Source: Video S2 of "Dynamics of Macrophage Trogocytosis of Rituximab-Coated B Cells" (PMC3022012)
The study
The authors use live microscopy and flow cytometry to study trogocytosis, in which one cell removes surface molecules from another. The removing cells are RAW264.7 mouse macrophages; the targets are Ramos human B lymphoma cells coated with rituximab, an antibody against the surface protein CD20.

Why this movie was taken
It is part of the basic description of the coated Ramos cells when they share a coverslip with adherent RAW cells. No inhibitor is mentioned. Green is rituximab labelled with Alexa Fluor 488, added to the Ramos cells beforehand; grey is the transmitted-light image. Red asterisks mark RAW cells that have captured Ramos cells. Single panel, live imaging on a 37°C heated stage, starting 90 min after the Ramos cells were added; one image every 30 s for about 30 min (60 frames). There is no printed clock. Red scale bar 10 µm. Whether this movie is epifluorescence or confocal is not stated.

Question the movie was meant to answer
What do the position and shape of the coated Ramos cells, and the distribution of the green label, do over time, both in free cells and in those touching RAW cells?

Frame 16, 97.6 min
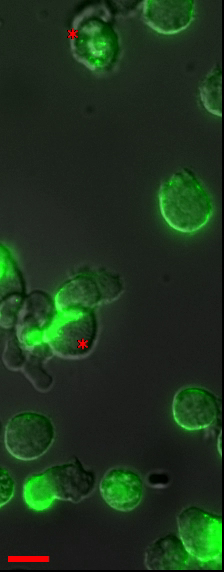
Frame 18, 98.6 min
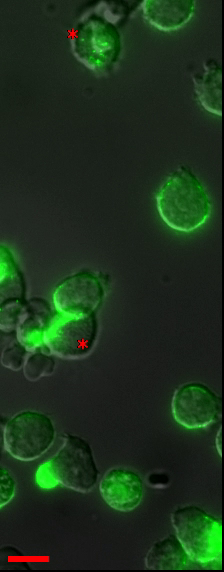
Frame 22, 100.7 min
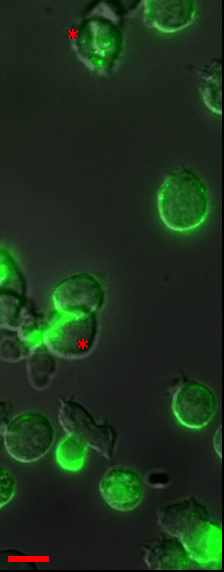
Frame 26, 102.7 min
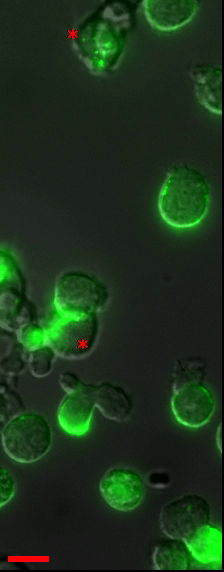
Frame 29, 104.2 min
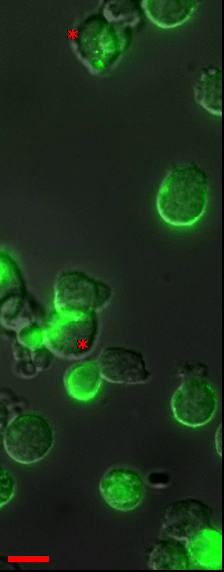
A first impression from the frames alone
One coated B cell builds, dissolves and rebuilds a rituximab cap without lasting macrophage contact. Seen: rim label at frame 12 is packed into a rear knob by frames 16-18, spreads to a near-complete ring by frames 44-45, then re-forms as a rear crescent by frames 49-51 and persists to frame 60. Established: crosslinked surface proteins can be capped by cortical actin flow, and lymphocyte uropods collect raft proteins. Inference: rituximab-CD20 here is neither frozen in an aggregate nor dependent on an effector cell for clustering. Its position follows the B cell's own polarity within a minute or two. That changes the antigen density a macrophage would meet at each face of the target.

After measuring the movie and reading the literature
Antibody cap on roaming B cell comes and goes
A moving lymphoma B cell gathers the drug antibody on its surface at its rear, spreads it out when it rounds up, then gathers it again, a reversible behaviour the source paper already describes.

What cannot be tested here comes first: no z-stack, membrane dye on free cells, actin reporter or Fab comparison is available, so mechanism and cause stay open. The behaviour itself is clear, and the paper already reports it.

One of the five free Ramos cells wholly inside the S2 field does the full sequence; the other four stay round. The cell enters ring-labelled and, over frames 13-17, elongates and packs its label into a rear knob. At frames 17-18 the knob reads 222-225 and the front lobe 19, with background 2; the knob is clipped, so contrast is a lower limit. From frame 36 the dark lobe is drawn in, and at 44-48 label surrounds the cell again, near-complete but not uniform (ratio 1.09-1.41). By 49-51 a rear crescent has returned (ratio 2.0-2.3) and it lasts to the end. Caps form in one to two minutes; the first takes about four to unwind.

Summed green is similar before, between and during the second cap (197-208, 195-206, 202-215). It reads lower, 158-168, in the first cap, where the knob is clipped and part of the cell is outside the disc. Macrophage contact is not the trigger for this cell: the RAW cell is touched only at 30-33, seven minutes after the first cap, and none touches during the second.

Other movies bear this out, with limits. The S1 cell, alone, cycles. In S5, five of seven free cells are capped at some time; three return to round, two do not within 30 minutes, and one clearly and one weakly cap twice. So reversal is common but not universal in these fields. In S3 and S4 captured cells hold label at the macrophage.

The paper describes polarisation without a trogocytic cell, back-end concentration citing S1 and S2, and rapid reversal with redistribution. The S2 legend makes this cell its subject. Fig 1 shows the cycle and Fig 3 its loss after PAO. The link from antigen distribution to trogocytosis is in its Discussion, which leaves open whether rituximab causes the polarity. Rituximab capping in fixed Raji cells and actin-dependent T-cell uropod caps are related known results.

What is left is our timing, and one passing contact of a capped rear with an occupied macrophage without measurable loss: a single event seen in projection.

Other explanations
1. Rotation or focus change only, about 3%: the dark lobe is joined to the knob by a neck and is drawn into a ringed cell; S1 re-caps at a new angle through a ring. No z-stack to exclude it formally.
2. Membrane bunching in the knob as a major contributor, about 15%: no dye in S1, S2 or S5. Fig 2A-B show PKH26 around Ramos cells with rituximab at the interface, but those cells are captured, and Fig 5C shows RAW uptake, so neither tests free cells.
3. Macrophage contact triggers the cap, under 3% for this cell: first cap 7 min before RAW contact, second with no RAW cell touching. Contact with another Ramos cell is not formally excluded, though S1 caps with none.
4. Two separate cells, one bright and one dark: under 1%, because of the neck and absorption.
5. Saturation or bleaching artefact, about 1%: clipping is real, but shape changes independently and green does not fall between ring states.

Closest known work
PMC3022012 (source, opened): same cells, label, cycle, reversal and independence from macrophages. Left as new: only a rim measurement of the S2 cell and the timing. PMC11231075 (passages opened): rituximab caps CD20 on Raji cells, fixed after 60 min; same polarisation, no live reversal. PMC3131241 (passages opened): flotillin and PSGL-1 cap at T-cell uropods opposite ruffles, actin-dependent; similar rear sorting, different cells and proteins, caps described as stable.

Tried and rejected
Whole-cell masks merged with neighbours or lagged; dropped for the green-body rim profile. Rim ratio at frames 16-38 rejected as a polarity measure; knob against lobe used instead. Automatic front-lobe placement at 19, 20, 32, 34, 36 and 38 was not checked by eye and may hit neck or halo, so only 17-18 are quoted. Bleaching as cause of the ring: rejected. Three literature searches found no closer live-imaging paper. Correction: my first version said four searches had been planned; that had no basis and is withdrawn. It also described S5 only by its returning cells; the non-returning ones are now counted.

